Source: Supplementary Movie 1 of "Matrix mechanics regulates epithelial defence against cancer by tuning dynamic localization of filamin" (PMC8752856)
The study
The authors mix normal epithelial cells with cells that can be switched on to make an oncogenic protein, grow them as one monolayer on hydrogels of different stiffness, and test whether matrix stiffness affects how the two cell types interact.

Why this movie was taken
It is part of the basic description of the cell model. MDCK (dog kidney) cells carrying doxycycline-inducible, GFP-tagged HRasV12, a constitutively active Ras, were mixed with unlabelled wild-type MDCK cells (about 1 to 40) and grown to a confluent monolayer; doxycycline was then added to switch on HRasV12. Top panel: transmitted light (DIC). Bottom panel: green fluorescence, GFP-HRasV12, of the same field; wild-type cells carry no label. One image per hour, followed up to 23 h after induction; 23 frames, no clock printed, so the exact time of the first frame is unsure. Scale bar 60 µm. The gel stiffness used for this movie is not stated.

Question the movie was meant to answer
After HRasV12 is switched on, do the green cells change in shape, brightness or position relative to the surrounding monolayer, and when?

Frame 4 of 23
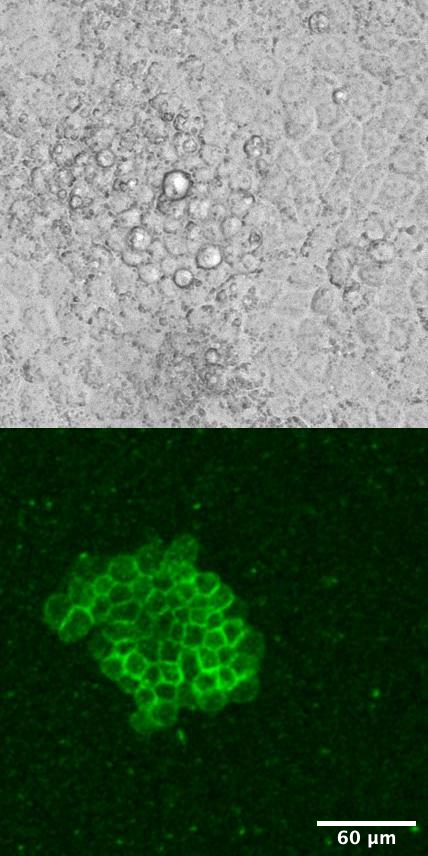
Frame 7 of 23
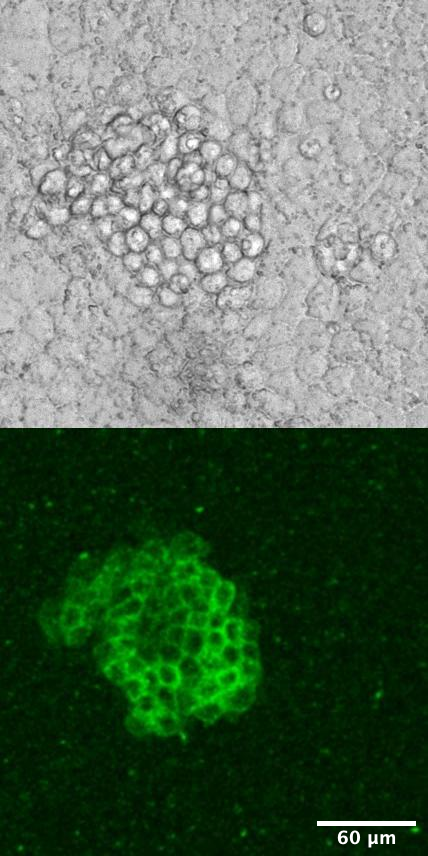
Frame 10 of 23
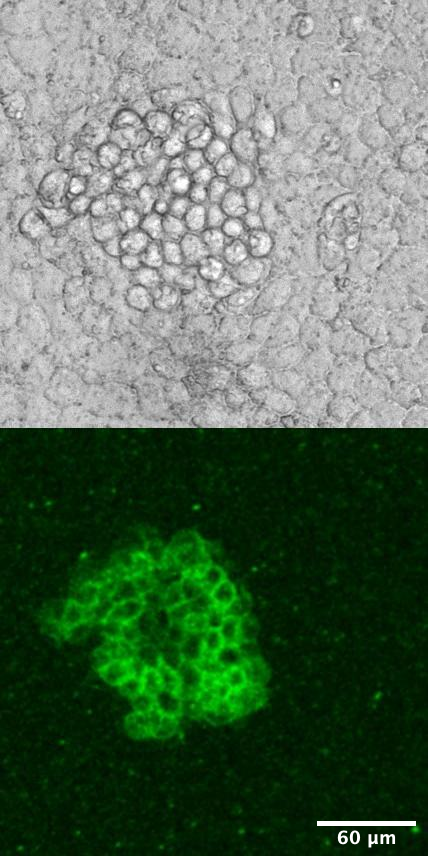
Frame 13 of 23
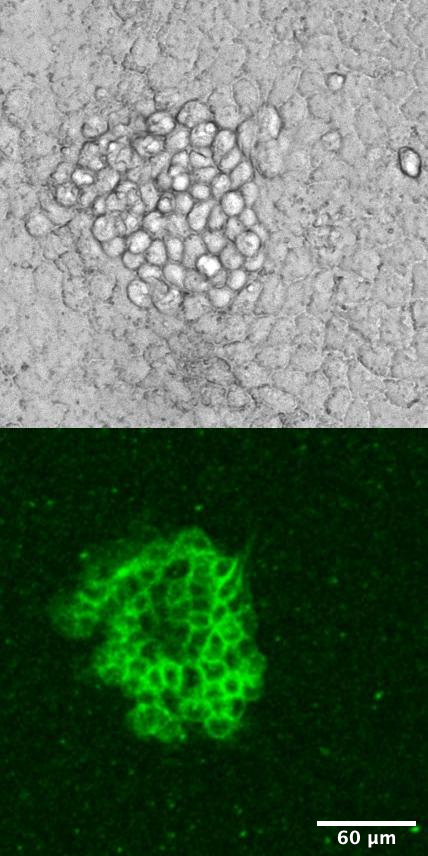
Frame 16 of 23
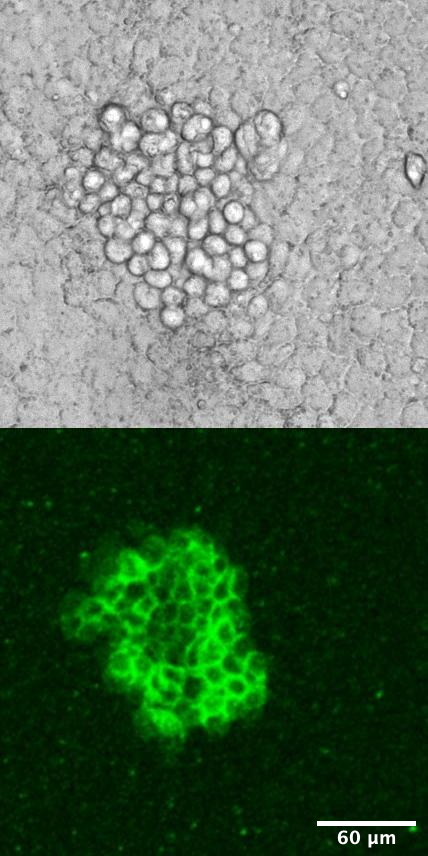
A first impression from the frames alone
The late cleft opens along a seam already visible as a straight row of mutant junctions about 15 h earlier. Seen: in frames 3-4 GFP-HRasV12 marks an unusually straight run of junctions from the centre toward the lower rim. A faint straight line or notch stays near that place in frames 7-11 and 13-18, and the frame 19 cleft lies at nearly the same position and orientation in the field. Inference: the split may be set by an old boundary, such as the contact between two founder subclones, a weakly adhesive interface or a substrate feature, rather than arising at random. A fixed GFP speck just beyond the notch and a dark patch in transmitted light lie roughly on the same axis, so a gel or debris feature is a real alternative. This would explain why a cohesive colony parts in one particular place.

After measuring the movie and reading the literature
Dark line returns beside an old junction row
In one Ras-mutant colony a dark line at about 19 h lies beside a straight row of junctions seen at 3-5 h, but it is a strip of dim cells present early, nearly lost for two hours and then seen again, not a split; why it returns there is unknown.

The test that would decide this, following the cells beside the early row to the late line, cannot be done: at one image per hour local identity is lost at frames 15-19. What follows concerns one site in one colony.

The first reader saw a straight junction row early and a cleft about 15 h later at the same place. The row is real: it is the strongest straight line inside the colony in 3 of 3 frames, 3-5. The frame-19 dark line is the strongest of its kind, with the same tilt, and 0.3-1.8% of random segments match it as well as the early row. The field does not drift.

The cleft is not a split. Its floor is above the cell-free background, and bright walls cross it at two levels in 6 of 6 frames 18-23. Transmitted light shows a cell within it. It does not widen, and in frames 21-23 a different line in the upper colony is stronger. It also lies beside the row: the dim minimum is to the right of the bright row in 16 of 16 early frames. Relative contrast is 0.40 both early and late, so in its middle third the dark strip is old rather than newly opened.

Three measurements go against calling it wholly ordinary. Of 23 other axes with comparably deep early troughs, none kept such a trough. The seam's fall from frames 17-18 to frame 19 was larger than in all 2750 random axes. And the strip was nearly lost at frames 17-18 (contrast 0.22, 0.08) before returning. Two measurements go against a continuous seam: the upper third is clear only in frames 3 and 19, and the lower third shifts or weakens at frames 12-15 and began as near-empty rim.

My preferred account is a short column of dim cells, masked or displaced while neighbours round and rearrange (one probably dividing; inferred) and then seen again. The cause of dimness, the identity of the cells and the reason for the place are untested. A boundary between founder lobes, a surface groove and a gel mark remain; fixed specks are too common to support the last.

The paper's matching panel appears to show this colony only to 7 h, and no figure opened shows an internal line. Movies 2 and 5 have clones too small to test it. The nearest opened paper describes detachment at clone edges.

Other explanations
1. An old boundary (two founder subclones or lobes, or weak junctions) sets the place. For: co-location (0.3-1.8%) and unusual return; a rim step near x 185-200 in frames 3-11. Against: no parting; near-loss at frame 18; trough beside the row. No lineage or cadherin label. About 15%.
2. Focus, height or surface groove. For: DIC focus or height jumps between frames 5 and 6; a DIC groove near x 180-185 in frames 20-23. Against: the seam trough persists across the frame 5-6 jump (contrast 0.37 to 0.39). About 10% as main cause.
3. Gel or debris mark. For: fixed speck at (181,307). Against: 121 stationary specks outside the colony, about 0.7 expected per 16 x 40 px patch. Gel not imaged. About 5%.
4. Coincidence. The figures of 0.3-1.8% and 0 of 23 argue against it, but the site was chosen after viewing and random segments overlap, so they are not clean p values. About 5%.

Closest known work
Nearest opened: PMC11558136 (passages): MDCK-aPKCi clusters confined by other epithelial cells sort, build tensile stress and detach at the cluster edge. Same: a cohesive clone confined by a neighbouring epithelium. Left as new: a line inside the clone at the place of an earlier junction row, in one colony, without detachment.
PMC8752856 (source, opened in passages): rounding and extrusion, no internal line.
Search results only, not opened: PMC7614879 (RasV12 and mitotic rounding); PMC4995041 (bond tension at straight fly compartment boundaries). The literature search was limited to six queries.

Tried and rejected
My own first account is withdrawn in two parts. (i) 'Contrast only grows because neighbours brighten': relative contrast is equal early and late, and the trough does fall by 33 grey levels from frames 17-18 to 19. (ii) 'Persistence is ordinary because cells stay put': whole-colony pattern correlation is 0.48, but 0 of 23 deep early troughs elsewhere stayed deep.
Rejected: stage drift; true cell-free gap. Uninformative: the speck. Rim tracing by threshold was spoiled where the speck merged with the colony and in frame 21. The first null run failed on an index error and was rerun. Single-cell tracking through frames 15-19 was not attempted.

